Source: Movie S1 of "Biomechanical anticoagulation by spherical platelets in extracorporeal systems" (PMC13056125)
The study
The authors compare blood containing normal, disc-shaped platelets with blood whose platelets were made spherical with colchicine, and ask how platelet shape and motion along a surface relate to platelet activation and clotting.

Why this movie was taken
It is the untreated control (discoid platelets) of the microfluidic test. The chip is H-shaped: two horizontal channels, one for blood and one for buffer, joined by a vertical channel that stands in for a vascular wound. The vertical and buffer channels are coated with collagen, the blood channel with bovine serum albumin. Blood is perfused at 4.5 µL/min (shear rate 600 per s) and PBS at 1 µL/min. Donor blood is from healthy human volunteers. The view is a single colour transmitted-light image; no fluorescent marker is evident. The printed clock runs from 00:00:17:12 to 00:06:09:23, apparently hours:minutes:seconds:frames; how it relates to the start of perfusion is not stated. There is no scale bar.

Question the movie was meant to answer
How does blood with discoid platelets behave in and around the vertical channel over time?

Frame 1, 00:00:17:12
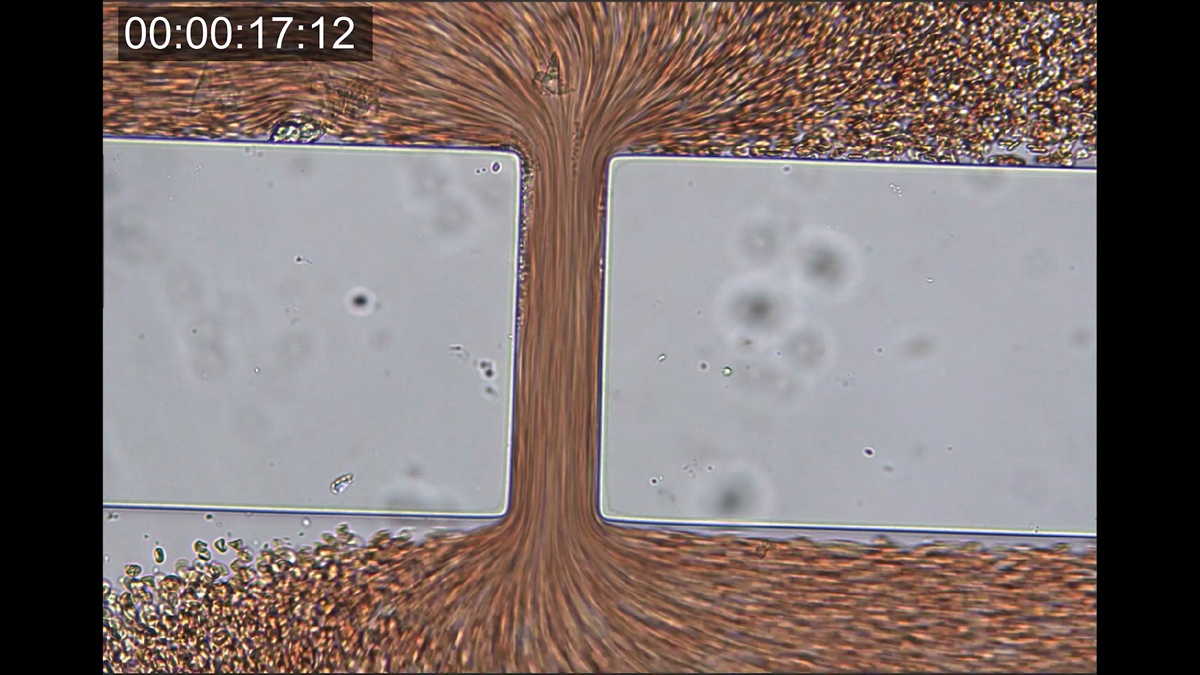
Whole blood is bleeding through an in vitro wound: the collagen-lined vertical channel lets it escape from the albumin-coated blood channel (probably the upper one) into the buffer channel. Red cells make nearly all the contrast, and in flowing blood they crowd the core and push platelets toward the walls. From other work, exposed collagen captures von Willebrand factor, which slows platelets through GPIb; GPVI then signals activation, and integrins, ADP and thromboxane build a plug that thrombin and fibrin can reinforce. Here the platelets keep their normal disc shape, so this run sets the baseline for how well they adhere, activate and close the wound.

At this moment the wound is open. Red cells blur into continuous streaks that converge at its entrance, run parallel through nearly its full width and fan out into the buffer channel. Cells are individually resolved in the far arms of both channels, so flow there is much slower, and a cell-poor buffer margin persists beside the exit. Small granules already line the upper wound walls, mainly on one side; they are probably the first adherent platelets, though single platelets cannot be identified without a label. The larger clumps near the entrance could be small aggregates or debris.

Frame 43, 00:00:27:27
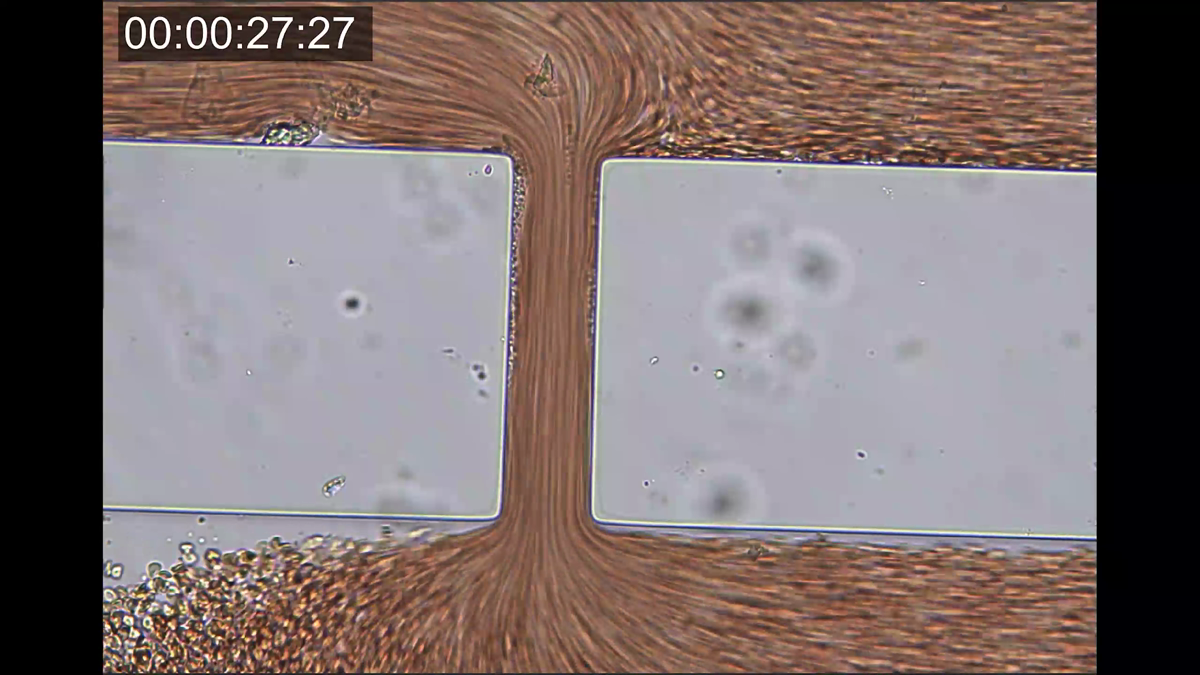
Platelets are probably extending their deposit along the collagen while the wound still bleeds freely. The granular lining on the side that was already coated lengthens from about half to about 60% of the way down and becomes coarser around its middle. On the opposite wall, faint granules become a clear thin patch about a third of the way down. This gradual growth fits platelets tethering through von Willebrand factor and GPIb, then recruiting others, though activation itself is not visible. The deposit remains shallow and red cells still stream through most of the lumen, so it has not sealed anything.

The blood-channel flow changes much more abruptly: within about half a second near 23 s, red cells in the slow arm blur into streaks, and those in the opposite arm seem to speed up too. Blood now seems to divide, part entering the wound and part passing it, leaving a slow pocket beside the entrance where cells stay resolved. Growing resistance in the wound could divert blood, but this switch is too sudden, so a pump or outlet pressure change is likelier.

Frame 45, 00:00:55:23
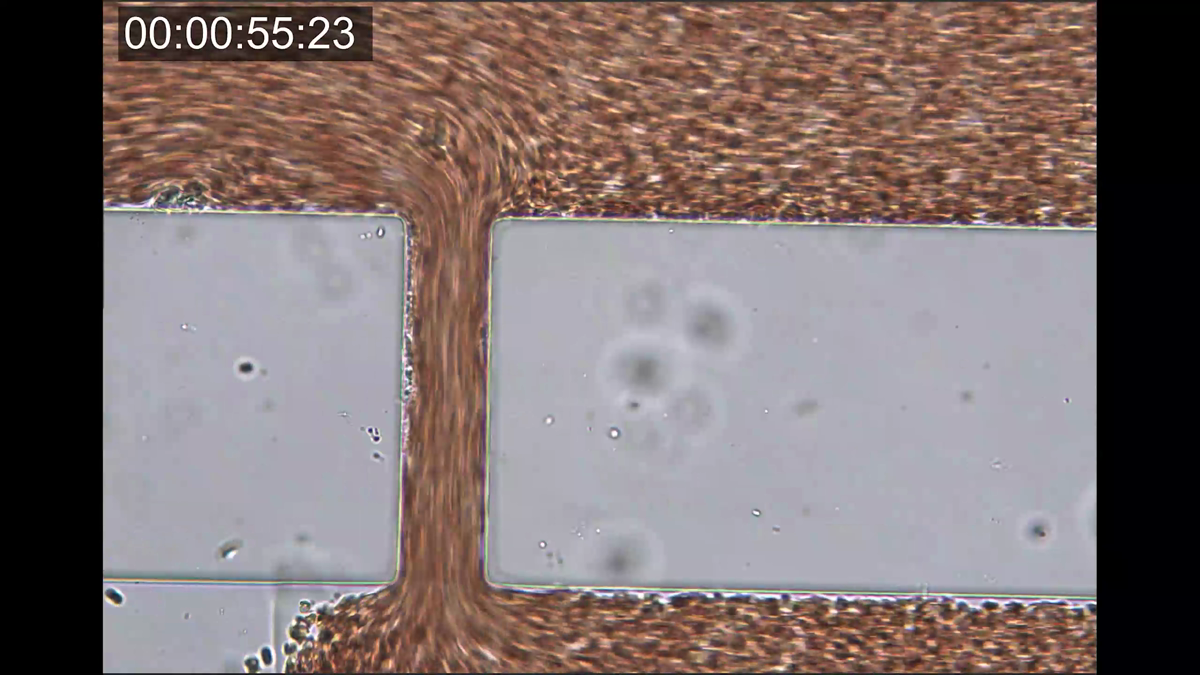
Platelets have probably consolidated their deposit on the collagen during about 28 s that were not filmed, and blood still escapes freely. Along the more heavily coated wall the lining is now coarsest about midway down, where only fine granules lay before. That fits platelets being captured onto platelets already attached, or material shifted downstream from the entrance, where the lining now looks thinner; a focus change makes thickness hard to compare. The opposite wall still holds only a thin patch, and red cells fill most of the lumen.

Beside the exit, PBS has pushed the blood back from beyond the field to a steep front about one and a half wound widths away, so the pressure balance has clearly shifted toward buffer. Weaker blood outflow or a stronger buffer flow would both do this. Red cells also leave shorter streaks in the wound and downstream blood-channel arm. This cannot be read as slower bleeding, because focus and frame timing change across the same break and exposure may have too. A pressure change explains the new balance better than such a shallow deposit.

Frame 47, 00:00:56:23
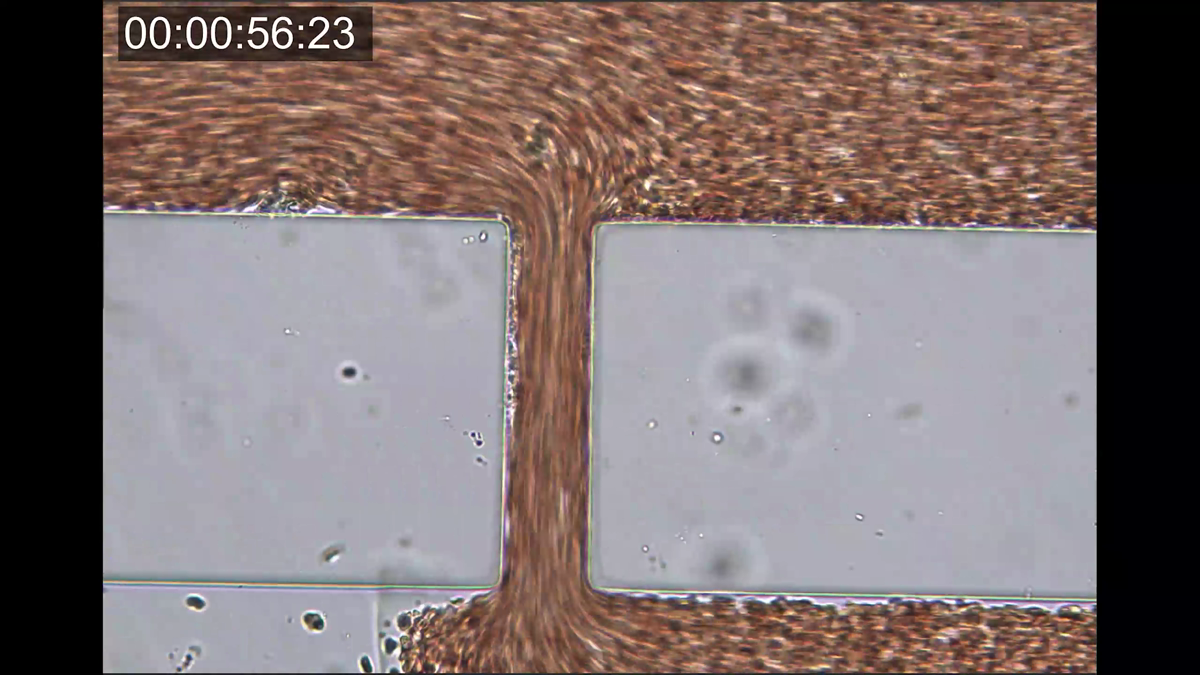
Bleeding and platelet deposition barely change over this second; the field has shifted along the chip, so everything fixed to the device moves together. That shift helps show what is attached. The coarse lining midway down the wound wall keeps its place and depth, as expected of platelets already held firmly on collagen. Fine granules can also be followed up toward the entrance, which weakens my earlier suggestion that material there had moved downstream; focus probably made it look thin.

The clump just above the entrance and the one on the nearby blood-channel wall also stay put while red cells stream past. They are therefore anchored rather than carried by the blood, though they could still be platelet aggregates or trapped debris on this albumin-coated side.

Red cells still fill most of the lumen, and the PBS front beside the exit holds its distance from the wound, so outflow and buffer are close to balance over this interval. A few isolated cells lie beyond it in the buffer.

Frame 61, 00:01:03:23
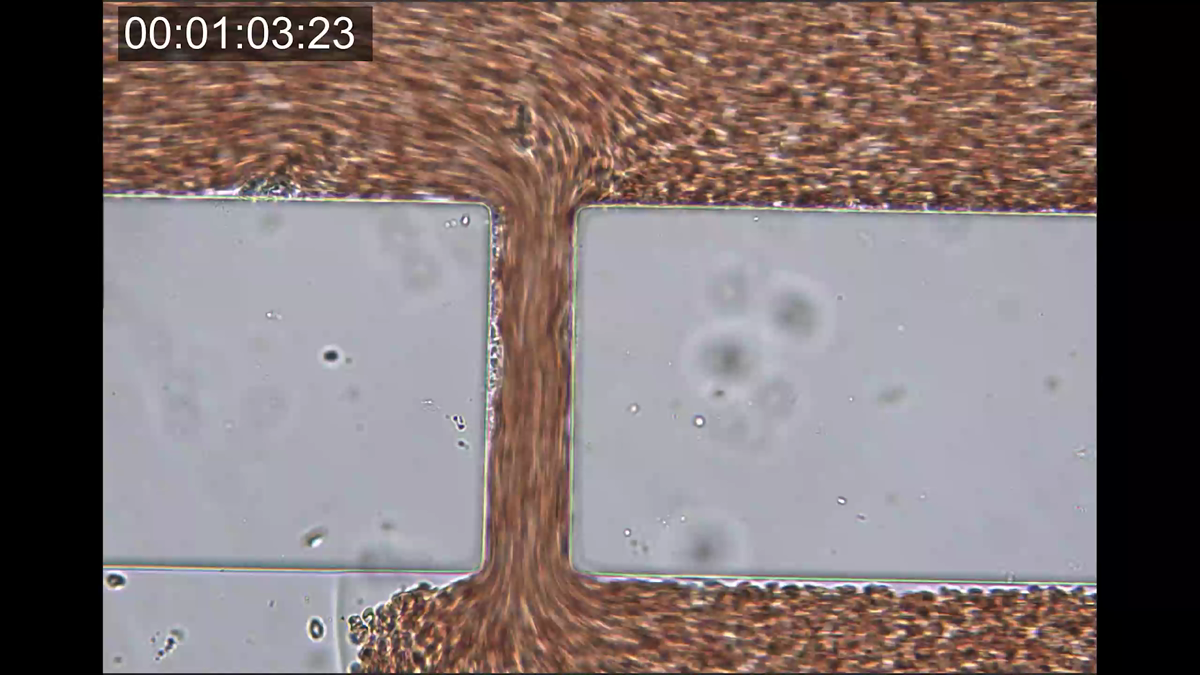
Platelets are probably adding to the deposit on the less-coated wound wall, while blood still escapes freely. About a third of the way down that wall, the thin patch has become a small bump that recurs at the same spot, and the adjacent red-cell stream bends slightly around it. That fits a small aggregate held on collagen, but it narrows the lumen only locally. The thicker lining opposite keeps its coarse middle stretch without clear growth.

The clump above the entrance stays in place but changes outline from moment to moment as blood passes. It is therefore attached yet flexible, as a loose aggregate or a trapped fibre would be.

Red cells leave streaks of unchanged length in the wound and in both blood-channel arms, so there is no sign that supply or escape is slowing. Beside the exit, the blood front has wavered and now bulges roughly a quarter of a wound width farther into the PBS, so buffer is no longer gaining. With the wound so open, shifting pressures explain this better than clotting.

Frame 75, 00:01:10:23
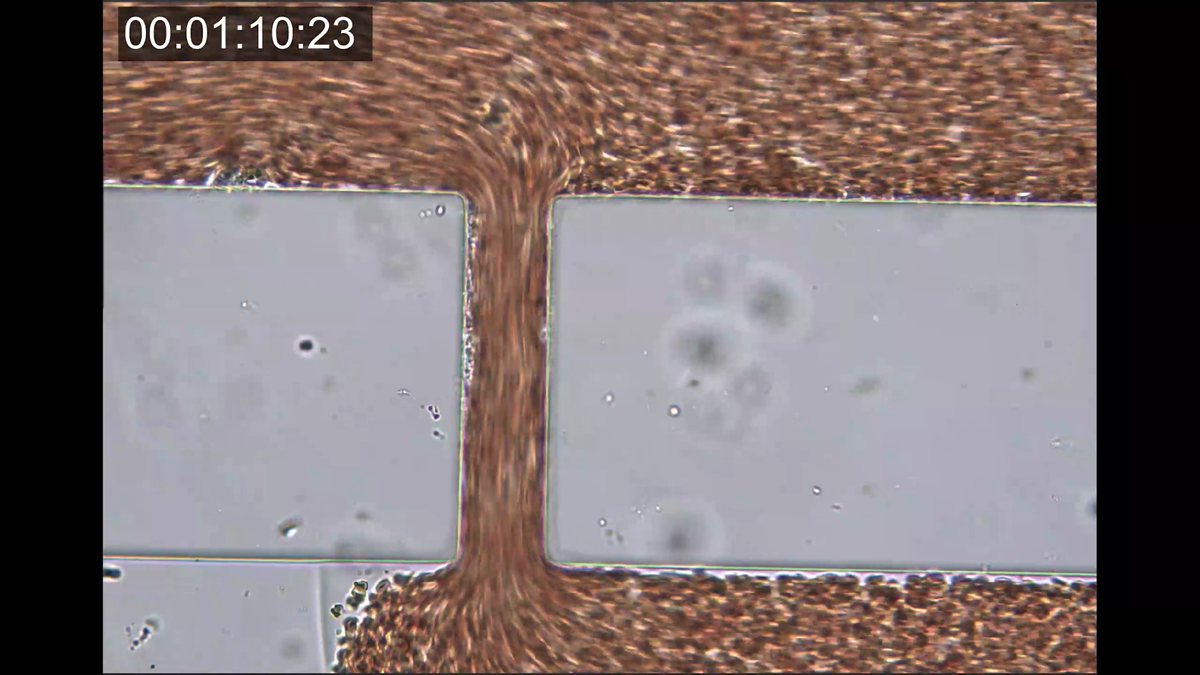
Bleeding through the wound continues with little visible change, so clotting has not advanced measurably in these seven seconds. Platelets probably keep arriving, but the granular lining on the more heavily coated wall neither thickens nor clearly spreads. It holds its place against the stream, supporting firm attachment to the collagen. The small bump on the opposite wall is still about a third of the way down, though it looked fainter for part of the interval. It is therefore probably an attached patch, but slight focus changes make its growth since the earlier note uncertain.

Red cells still stream through almost the whole lumen, and the clump above the entrance stays anchored. Beside the exit, the blood front wavers back and forth without a lasting advance, as loosely packed red cells at its edge shift. Isolated cells in the PBS change position too, so that fluid is moving. Outflow and buffer therefore stay close to balance, with no sign of a plug cutting the outflow.

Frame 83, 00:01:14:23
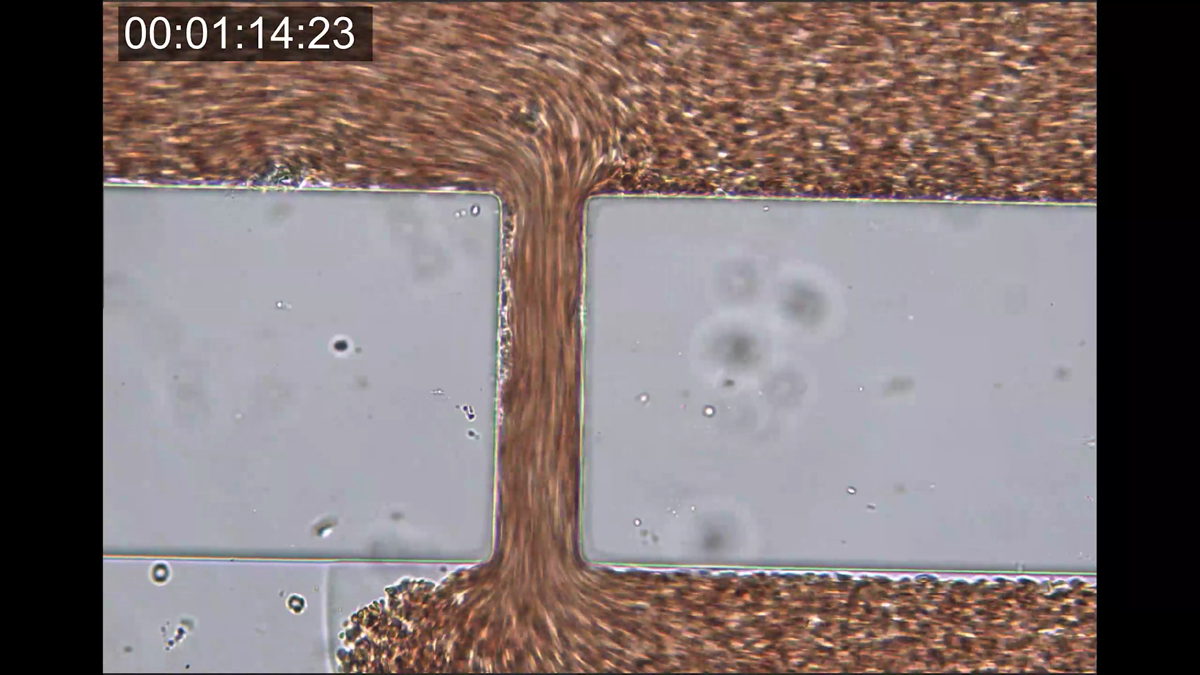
Blood is still escaping freely and pushes slightly farther into the buffer channel, so the platelets have not yet limited the outflow. Measured from the wound exit, which moves with the shifted field, the red-cell front advances by roughly a third of the wound's width. Most of this comes in the first second, followed by a slight retreat and recovery. A faint line just ahead of the front advances with it, probably the boundary between cell-poor plasma and PBS. Isolated cells come and go beyond it. A small pressure shift is the likelier cause.

Platelets on the more heavily coated wall keep their coarse lining from near the entrance to about midway, without measurable growth. On the opposite wall, the small bump is lost from view partway through and only a faint trace is visible at the end. My earlier reading of a growing aggregate there is therefore weak: focus may have hidden it, or loosely held material may have left.

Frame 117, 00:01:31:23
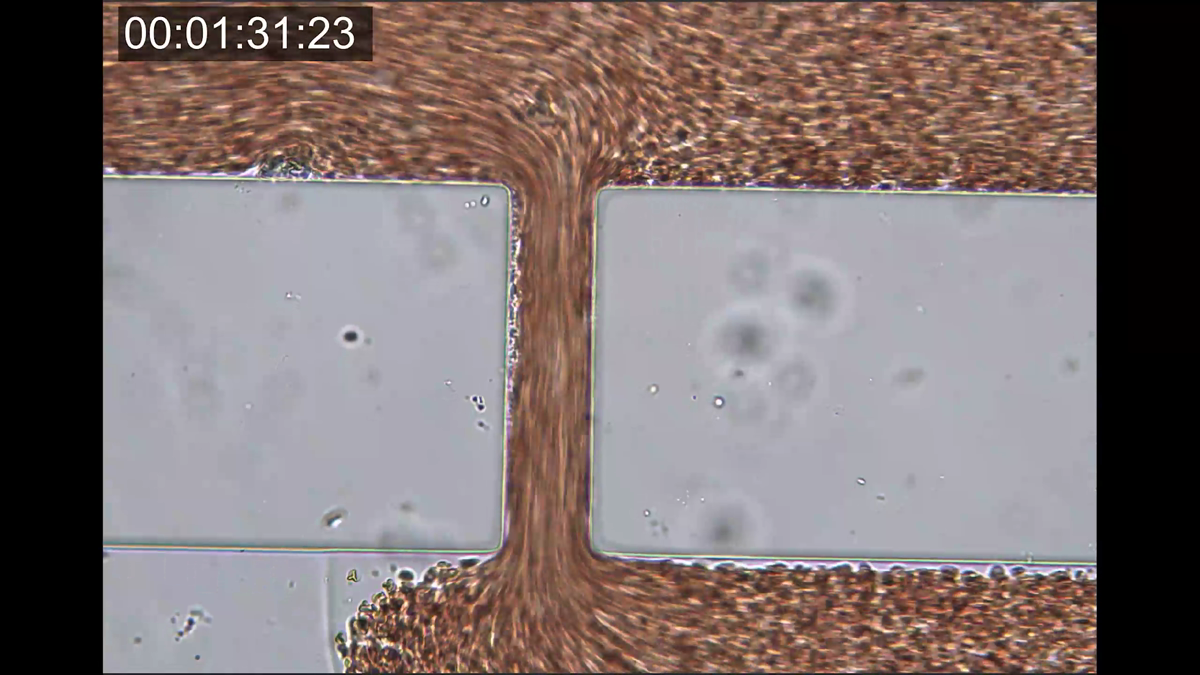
Blood still escapes freely through the wound, but platelets are probably filling in the deposit on its more heavily coated wall. The granular lining between the entrance and midway now looks more continuous, where material near the entrance had been thin, and it keeps this look through the second half of the interval. That fits new platelets adhering to collagen between those already held, or on top of them, although slight focus changes could exaggerate it.

On the opposite wall, the small bump returns at the same spot, about a third of the way down, near 1:21 and again near 1:27. A small attached patch therefore probably remained there, hidden at times by passing red cells or focus, but it does not grow. Red cells fill nearly all the lumen.

The clump on the blood-channel wall upstream stays attached, and red cells bend around it more clearly. It may have gained material, but albumin should discourage platelet adhesion there, so trapped debris remains possible.

Beside the exit, the blood front retreats toward the wound and then returns slightly beyond its earlier position. Outflow and buffer remain in fluctuating balance, which does not suggest plugging.

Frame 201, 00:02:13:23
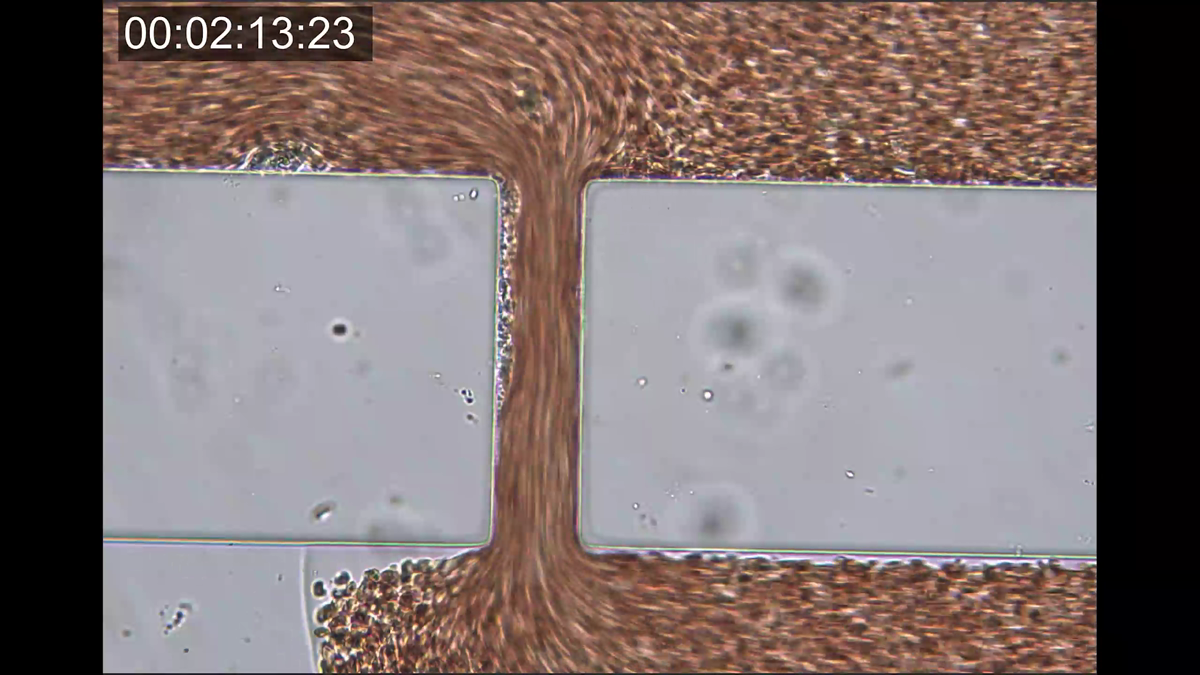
Platelets have clearly enlarged the deposit on the more heavily coated wound wall, the strongest growth so far, yet bleeding continues. The granular layer now runs unbroken from the entrance to about 60% of the way down. It fills roughly a fifth of the lumen at its thickest, and red cells curve around its tapering lower end. It builds gradually, as expected if platelets bind to those already attached, probably through integrin and fibrinogen with ADP and thromboxane recruiting more.

The opposite wall keeps only a thin patch, glimpsed at the same spot at 1:40, 1:50 and 1:59 without growing. Platelets marginated along the near wall of the supplying arm probably turn the corner onto the growing side, which could explain the asymmetry.

The clump upstream on the albumin-coated wall is also broader and deeper, making an aggregate likelier than inert debris, although it may have formed around debris.

Beside the exit, the blood front retreats, surges after about 1:52 to nearly three wound widths by 1:59, then partly recedes. The deposit narrows the wound without yet controlling outflow.

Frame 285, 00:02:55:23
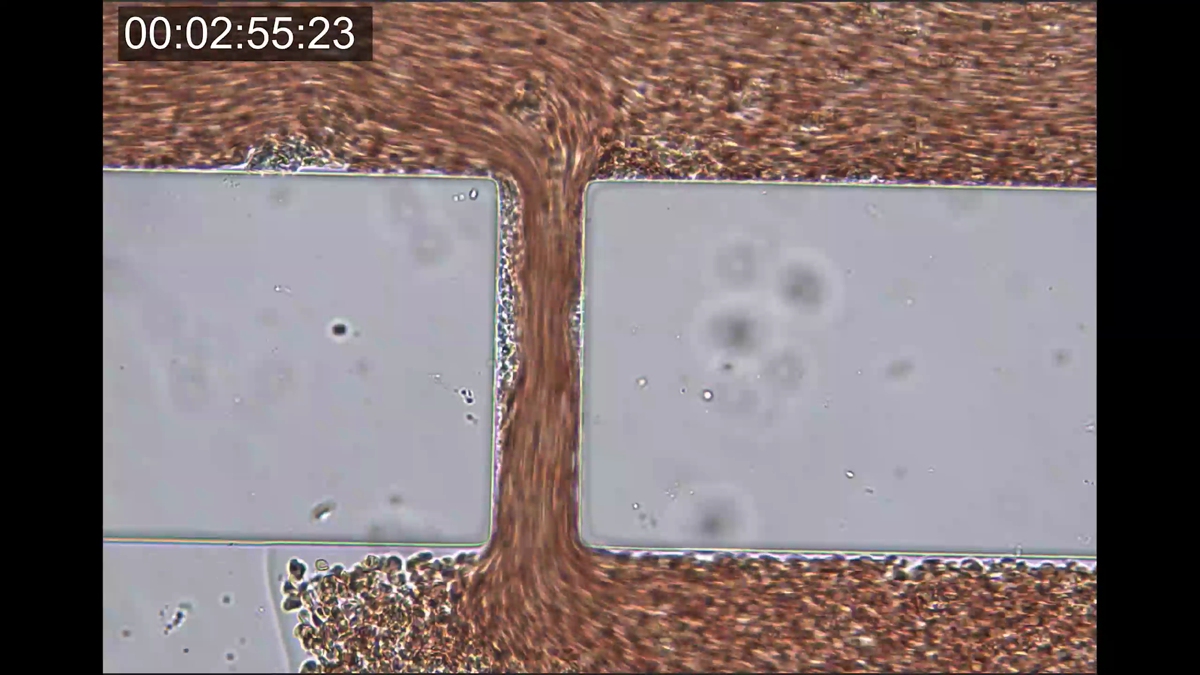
Platelets are now narrowing the wound from both sides, and bleeding through it is probably beginning to slow. The deposit on the more heavily coated wall thickens modestly to about a quarter of the lumen, while its reach stays near 60% of the way down. On the opposite wall, the patch that came and went a third of the way down becomes lasting from about 2:23 and then enlarges, so platelets are holding on there too.

Red cells leave shorter streaks in the wound and outgoing buffer arm late in the interval, but slightly longer ones in the blood-channel arm beyond the entrance. Slower escape with faster bypass is what rising wound resistance should produce, although an outlet pressure change could contribute.

The blood front beside the exit advances to about four wound widths near 2:32, then retreats to fewer than three by 2:38 and stays there, so it tracks pressure balance more than clotting.

